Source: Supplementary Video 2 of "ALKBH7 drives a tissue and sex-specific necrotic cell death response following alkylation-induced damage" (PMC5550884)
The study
The authors ask what the mitochondrial protein ALKBH7 does in the response to alkylating agents, using human 293T cells edited with CRISPR, mouse embryonic fibroblasts and knockout mice.

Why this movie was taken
It is one of six time-lapse movies of live 293T (human embryonic kidney) cells. It shows control cells, not ALKBH7-deficient ones, after 1 hour in serum-free medium with the alkylating agent MMS (methylmethane sulfonate); the supplement gives 1.2 mM, the methods 1.0 mM. A companion movie shows mock-treated control cells. Single panel: a grey transmitted-light-type view overlaid with green. The paper does not say what the green reports. The methods give a 20-min interval between frames (about 80 frames in the file); no clock or scale bar is visible in the first and last frames, and the exact start relative to treatment is not stated. Identification rests on the file's caption and order.

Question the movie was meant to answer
What happens to the shape, attachment and integrity of 293T control cells over time after MMS treatment, if anything, and when?

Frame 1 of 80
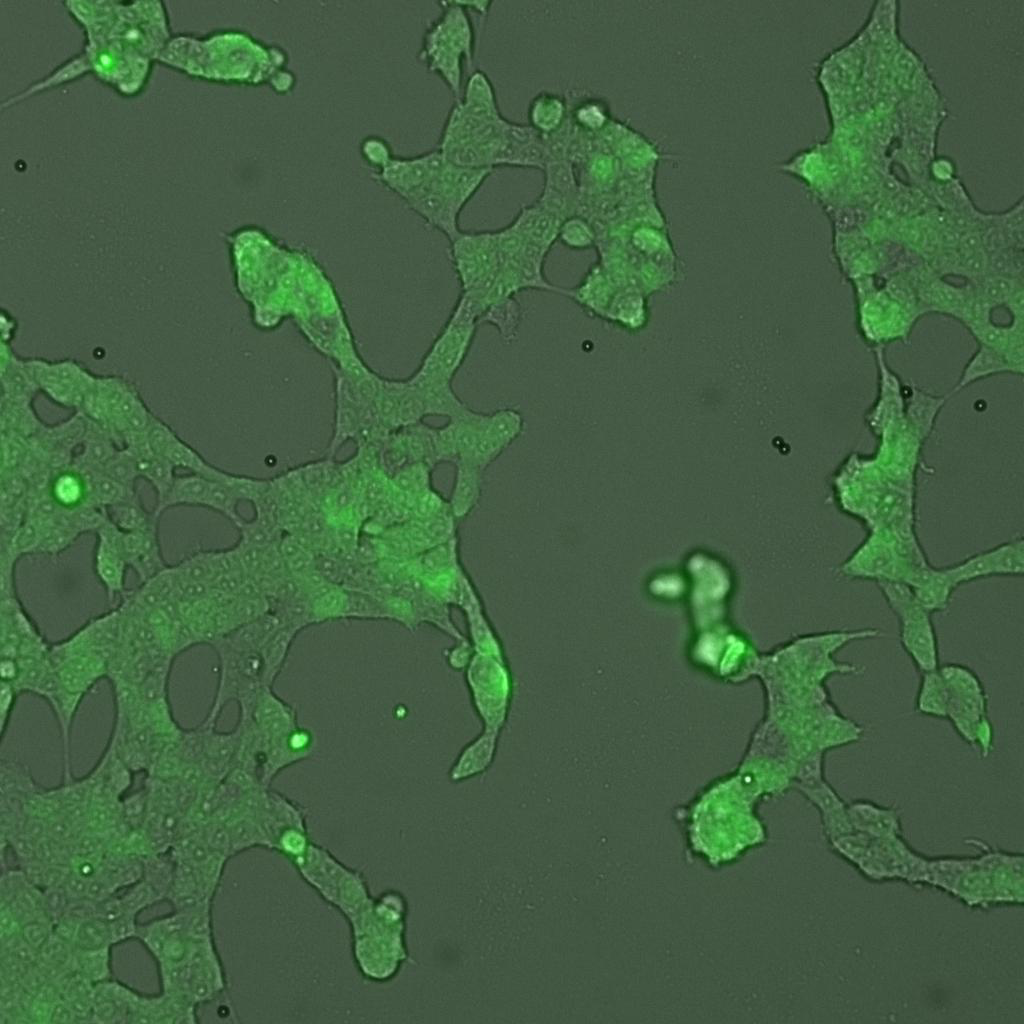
These are human 293T kidney-derived cells, which grow as loosely attached, epithelial-like islands. Each cell holds its flat shape through actin tension, adhesion to the dish and contacts with neighbours, all of which depend on ATP and an intact plasma membrane. MMS methylates DNA bases. From other work, base-excision repair of this damage creates strand breaks that activate PARP1; if activation is excessive, NAD and then ATP fall, and cells can die by necrosis. ALKBH7, a mitochondrial protein, has been linked to that death. These control cells should still carry it, so the movie asks whether and when they fail.

At this point most cells look structurally intact. They lie spread in continuous sheets joined by multicellular bridges, with nuclei and nucleoli discernible and fine processes anchoring some edges. A minority are rounded on or beside the islands; these could be dividing, weakly attached or already dying, and one frame cannot separate them. A few small, very bright bodies are probably dead cells or fragments. I see no general swelling, blebbing or detachment, so any DNA damage has not yet become a collapse of shape. The fluorescence varies between cells and is strongest in thicker, piled-up ones; its reporter is unspecified, so I won't read it as viability.

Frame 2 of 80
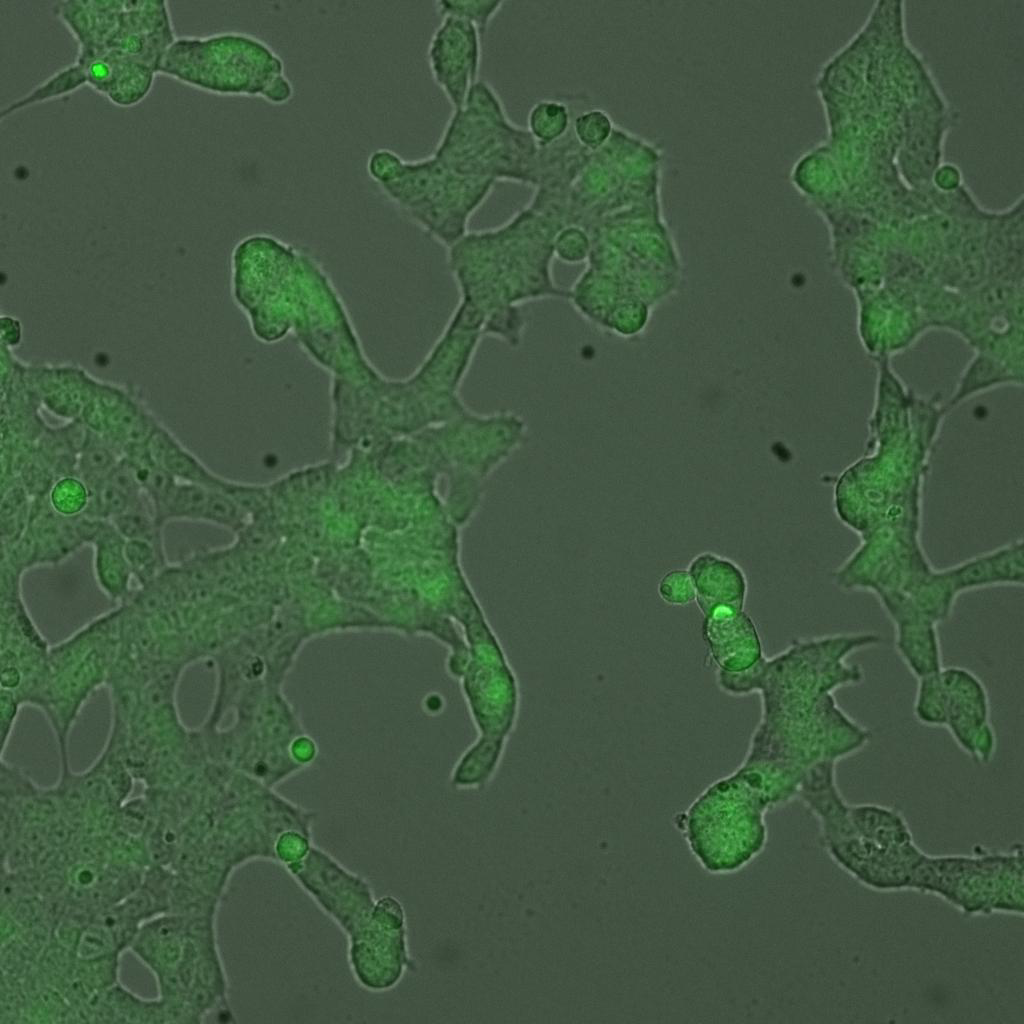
The sheets are still holding together over this nominal 20-minute step: cells keep their places, the bridges between islands persist, and I see no wave of detachment or lysis. That suggests ATP, adhesion and membrane integrity are not yet failing broadly, though DNA damage and PARP1 activation could already be under way unseen.

The clearest real movement is in the loosely attached cluster beside the small island, whose rounded cells have shifted and reoriented while staying joined to it. Weak adhesion would explain this as well as injury would. Several island-edge cells now look smoother and more domed where they had ragged or pointed margins. They may be retracting their attachments or beginning to swell, but the focus has moved higher, toward the cell tops, which could produce much of this look and the fainter gaps within the sheets.

One correction: some compact bright bodies I called probably dead now resolve as smooth, whole round cells, so their fate is open.

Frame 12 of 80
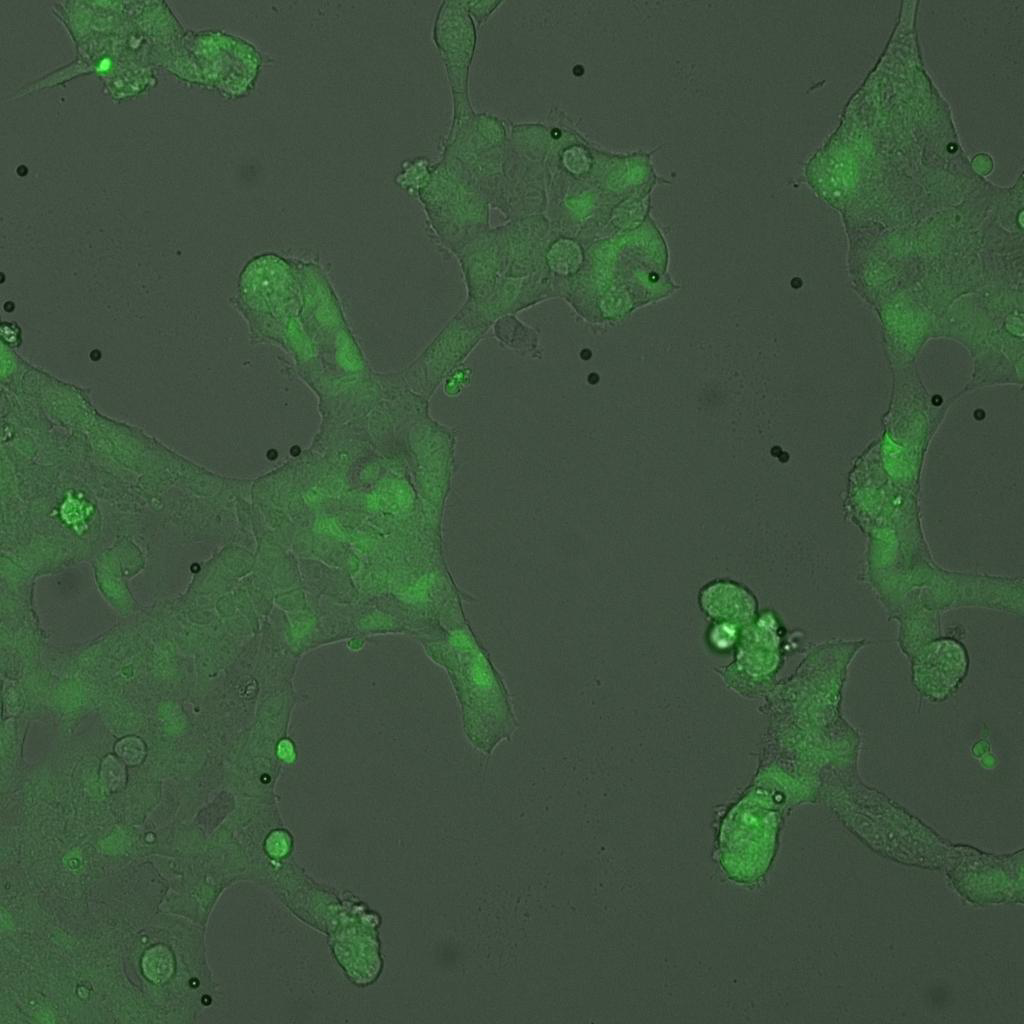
Most of the cells are still able to spread, and at least one divides, which argues against a population-wide energy collapse over this nominal 3.3 hours. At the upper island's edge a rounded cell elongates and cleaves between about frames 5 and 7, and both daughters flatten by frame 12; that needs a working spindle, actin assembly and new adhesion, hence ATP. In the left sheet, another rounded cell shows a bar like a metaphase plate for about two hours without cleaving, and a third also rounds up and waits. Mitotic delay is a reasonable guess, but three cells cannot tie it to MMS.

The sheets stay attached, and gaps in the upper island and large left sheet narrow or close while total covered area barely changes. The tail below the central sheet broadens into a flat, pointed foot. This also corrects my frame 2 suspicion: the domed margins were mostly a focus effect, not swelling.

Failure is so far local. The smooth round cell on the left sheet breaks into a knobbly cluster about midway. Blebs gather on the lower protruding lobe and on the upper island's side projection. Near the lower right, a small bright tip separates as its parent cell rounds up. Blebbing suggests cortical contraction against weakened membrane anchorage, as in apoptosis, though necrosis or reversible stress could also produce it.

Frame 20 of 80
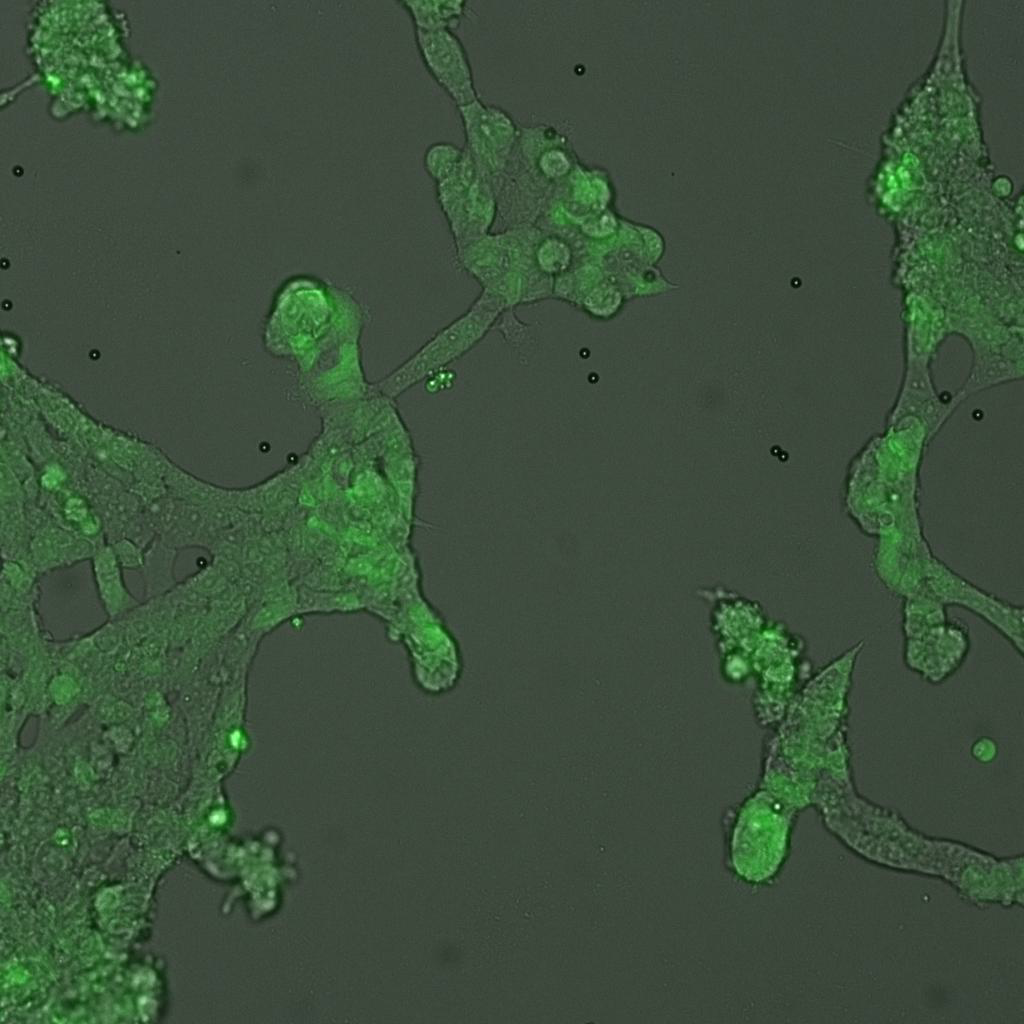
The cells have switched from spreading to contracting, and many are now blebbing, so failure is no longer confined to a few cells over these nominal 2.7 hours. Total covered area falls by roughly 10–15%. The pointed foot below the central sheet loses its grip early, then withdraws into a rounded stump. The upper island pulls inward and a gap reopens between its cells. The windows in the large left sheet do not widen, and the main bridges hold.

Blebbing spreads unevenly: the upper-left island is knobbly first, followed by the loose cluster's smooth cell, the lower end of the left sheet and the whole lower lobe, which finally curls up and lifts away. The right sheet's outer margin roughens only late. The upper island's side projection instead turns smooth, so its earlier blebs were reabsorbed or shed. The rounded, probably mitotic cells in the left sheet have still not cleaved when the sheet around them starts to bleb.

Retraction with blebbing implies that adhesions are yielding while actomyosin still pulls, which needs some remaining ATP. It looks more like contractile injury than swelling and rupture. Apoptosis or an early stage of PARP1-linked necrosis could both fit; shape alone cannot decide.

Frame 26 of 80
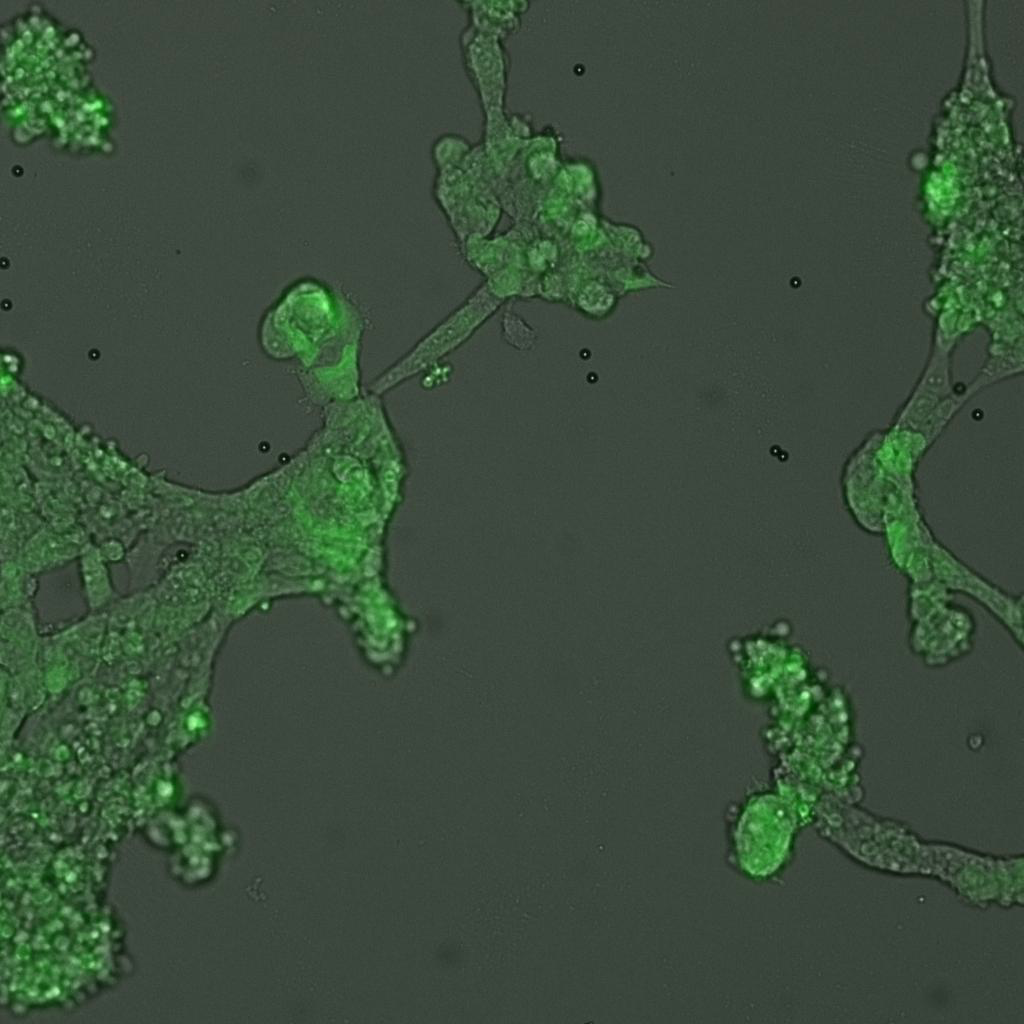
Blebbing now runs through the attached sheets rather than mainly their margins, so the contractile injury is becoming general over these nominal 2 hours, and the covered area shrinks by a further sixth or so. In the large left sheet it advances from the already knobbly lower part toward the upper edge. The lower-right island's smooth, pointed body draws in and blebs around mid-interval, and the central tail follows. The right sheet narrows as blebs cover it. The central junction, its upper projection and the lower-right ovoid cell stay smoother, so neighbours fail at different times. Bridges still hold, probably because junctions outlast the cell cortex's grip on its membrane.

One small body suggests a second stage. The bright tip shed earlier near the right-hand chain, now rounded into a smooth sphere, keeps its fluorescence until frame 24 and has none by frame 25, leaving a pale, smaller remnant. If the reporter is soluble, its membrane probably ruptured and leaked, as in necrosis, including lysis after apoptosis. It may be a cell fragment rather than a whole cell, so it says little about how intact cells die; most blebbed cells retain signal.

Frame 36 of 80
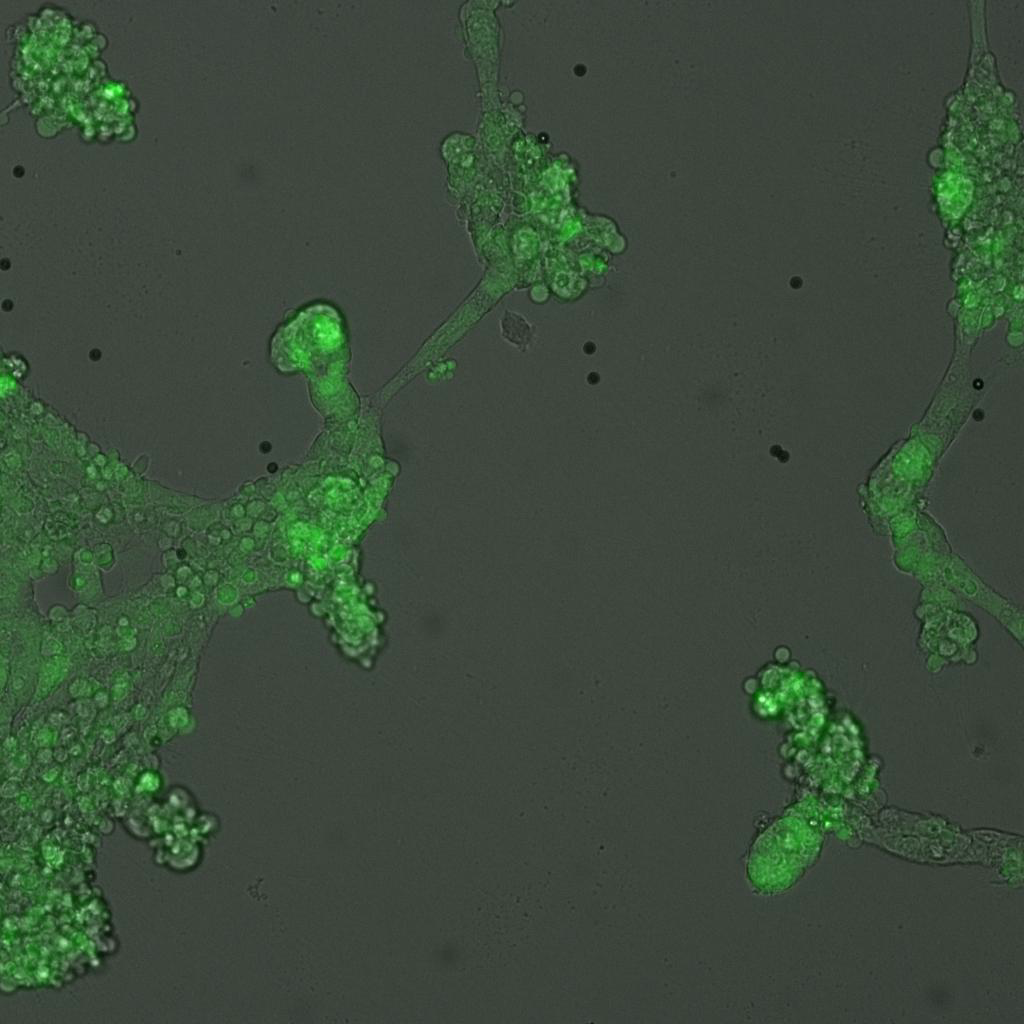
The injury has reached cells that were still holding out, and many blebs now look like lasting swellings rather than active, cycling ones. Over these nominal 3.3 hours the central junction becomes knobbly early, then draws inward. The upper island loses its pointed anchor around mid-interval and its outer cells pack into lobed clumps, so contraction continues there.

In the left sheet, fine surface knobs give way to fewer, larger, rounder blebs, though focus changes exaggerate this. On the lower-right island, the same round blebs persist over roughly the last five frames. Healthy cells usually rebuild actin beneath a bleb and pull it back within minutes (PMC4632591); persistence suggests that repair is failing, probably as ATP falls or the cortex comes apart. That would fit PARP1-linked energy loss, but late apoptosis remains possible.

A bright, compact round body on the left sheet's margin changes abruptly between frames 32 and 33: it dims by about a third as a fluorescent blister appears beside it. Its total signal falls only slightly, so the reporter appears to spread into an enclosed swelling rather than escape at once. The upper projection and lower-right ovoid cell still look mostly smooth, and the main bridges hold. Most cells keep their fluorescence, so abrupt loss has not become general.

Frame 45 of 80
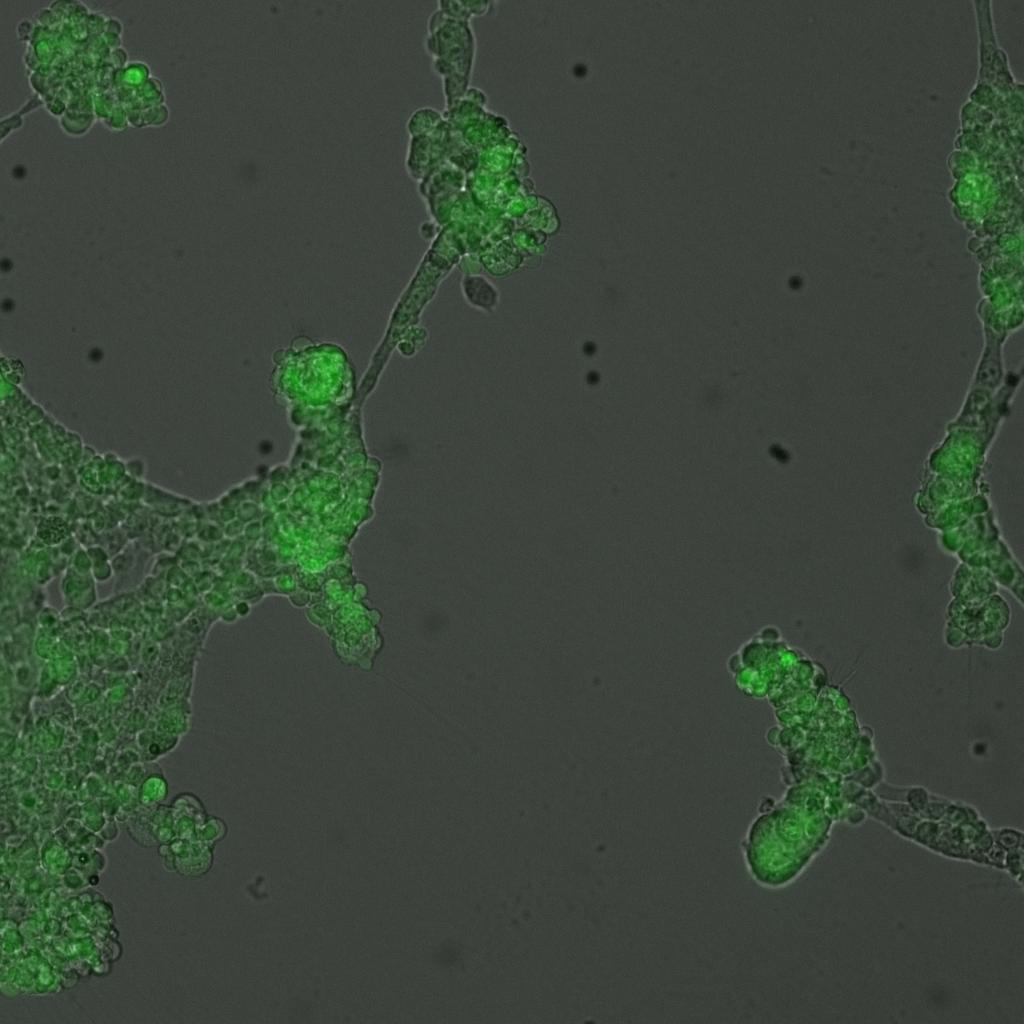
The islands are still contracting while blebs take over their remaining smooth surfaces, so over these nominal 3 hours mechanical tension outlasts normal cell shape. The upper island steadily packs tighter and swings in line with its bridges, and the bent right-hand chain straightens. The bridges are therefore still carrying load, with junctions and some adhesions holding. Continued actomyosin pulling would explain this and would need some ATP, which tempers my earlier suggestion of failing energy supply; elastic recoil as anchors let go could contribute.

The upper projection, a late holdout, now fails. Its stalk shortens and thickens as its head sinks toward the junction, with distinct blebs on the head by mid-interval. Rounded blebs also stud the lower-right bridge, while the ovoid cell stays mostly smooth. The sheet's new cobbled look is partly a focus change.

The blistered bright body on the left sheet's margin keeps fading, until it is hardly brighter than its neighbours; it is probably now leaking as well as swelling. Most other cells keep their fluorescence and I see no further abrupt loss, so widespread lysis is not evident. Slow necrosis and apoptosis both remain possible.

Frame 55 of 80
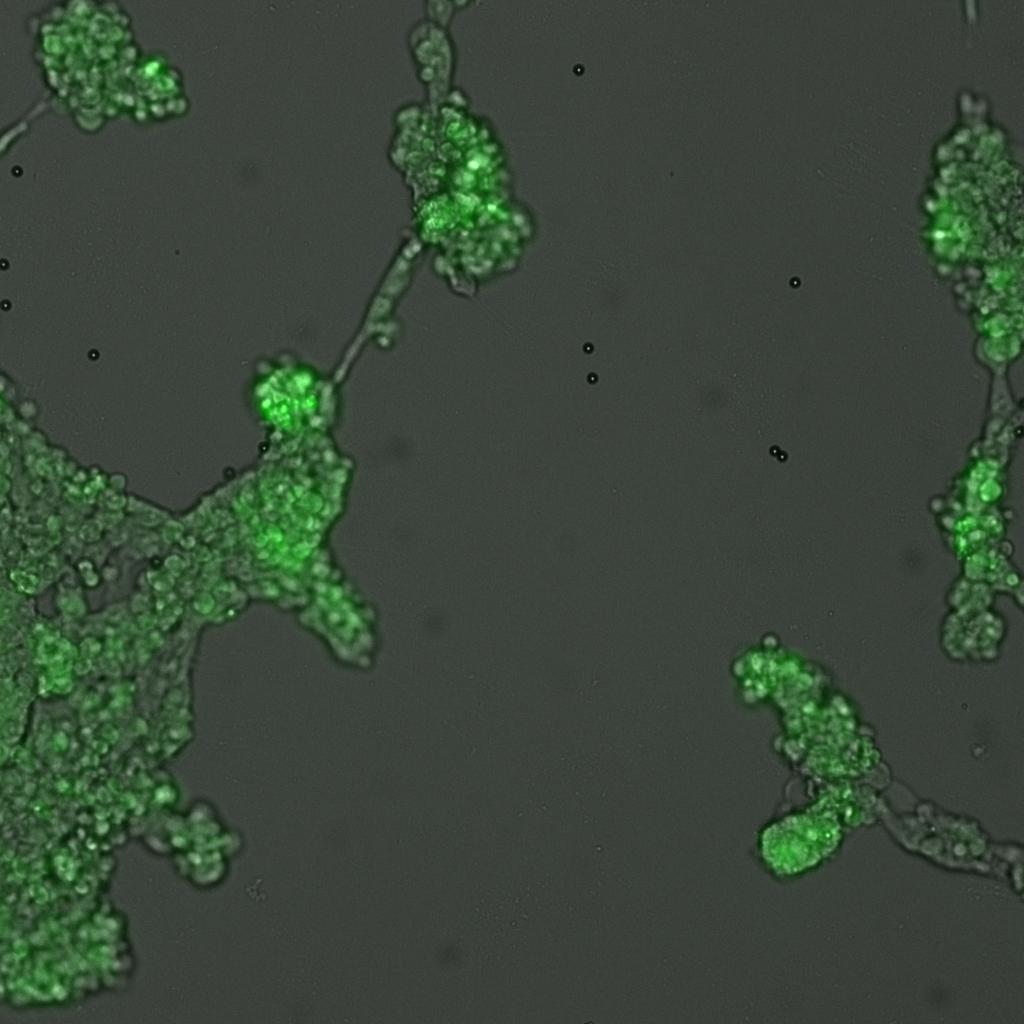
The cell network has begun to fail mechanically: over these nominal 3.3 hours one of its load-bearing bridges snaps. The bridge above the right-hand sheet is whole at frame 48 and parted at frame 49, leaving stumps on both sides. The sheet recoils toward the lower chain, fastest at first and then slowing over about two hours. That confirms the bridge was under tension, but elastic recoil would explain the motion without ongoing actomyosin work. The other main bridges hold. The central junction is drawn toward the large left sheet while the tip of its tail barely moves, so some attachment to the dish remains.

The lower-right ovoid cell is still the last prominent holdout. It draws in slightly but keeps a smooth outline; the patchy look of its fluorescence, as in the upper projection's head, comes largely from a shift of focus. Large, pale blebs beside the lower-right junction could be fluid-filled membrane, consistent with a shift toward swelling. Most cells retain signal, so widespread leakage is still not evident, and necrosis and apoptosis remain unresolved.

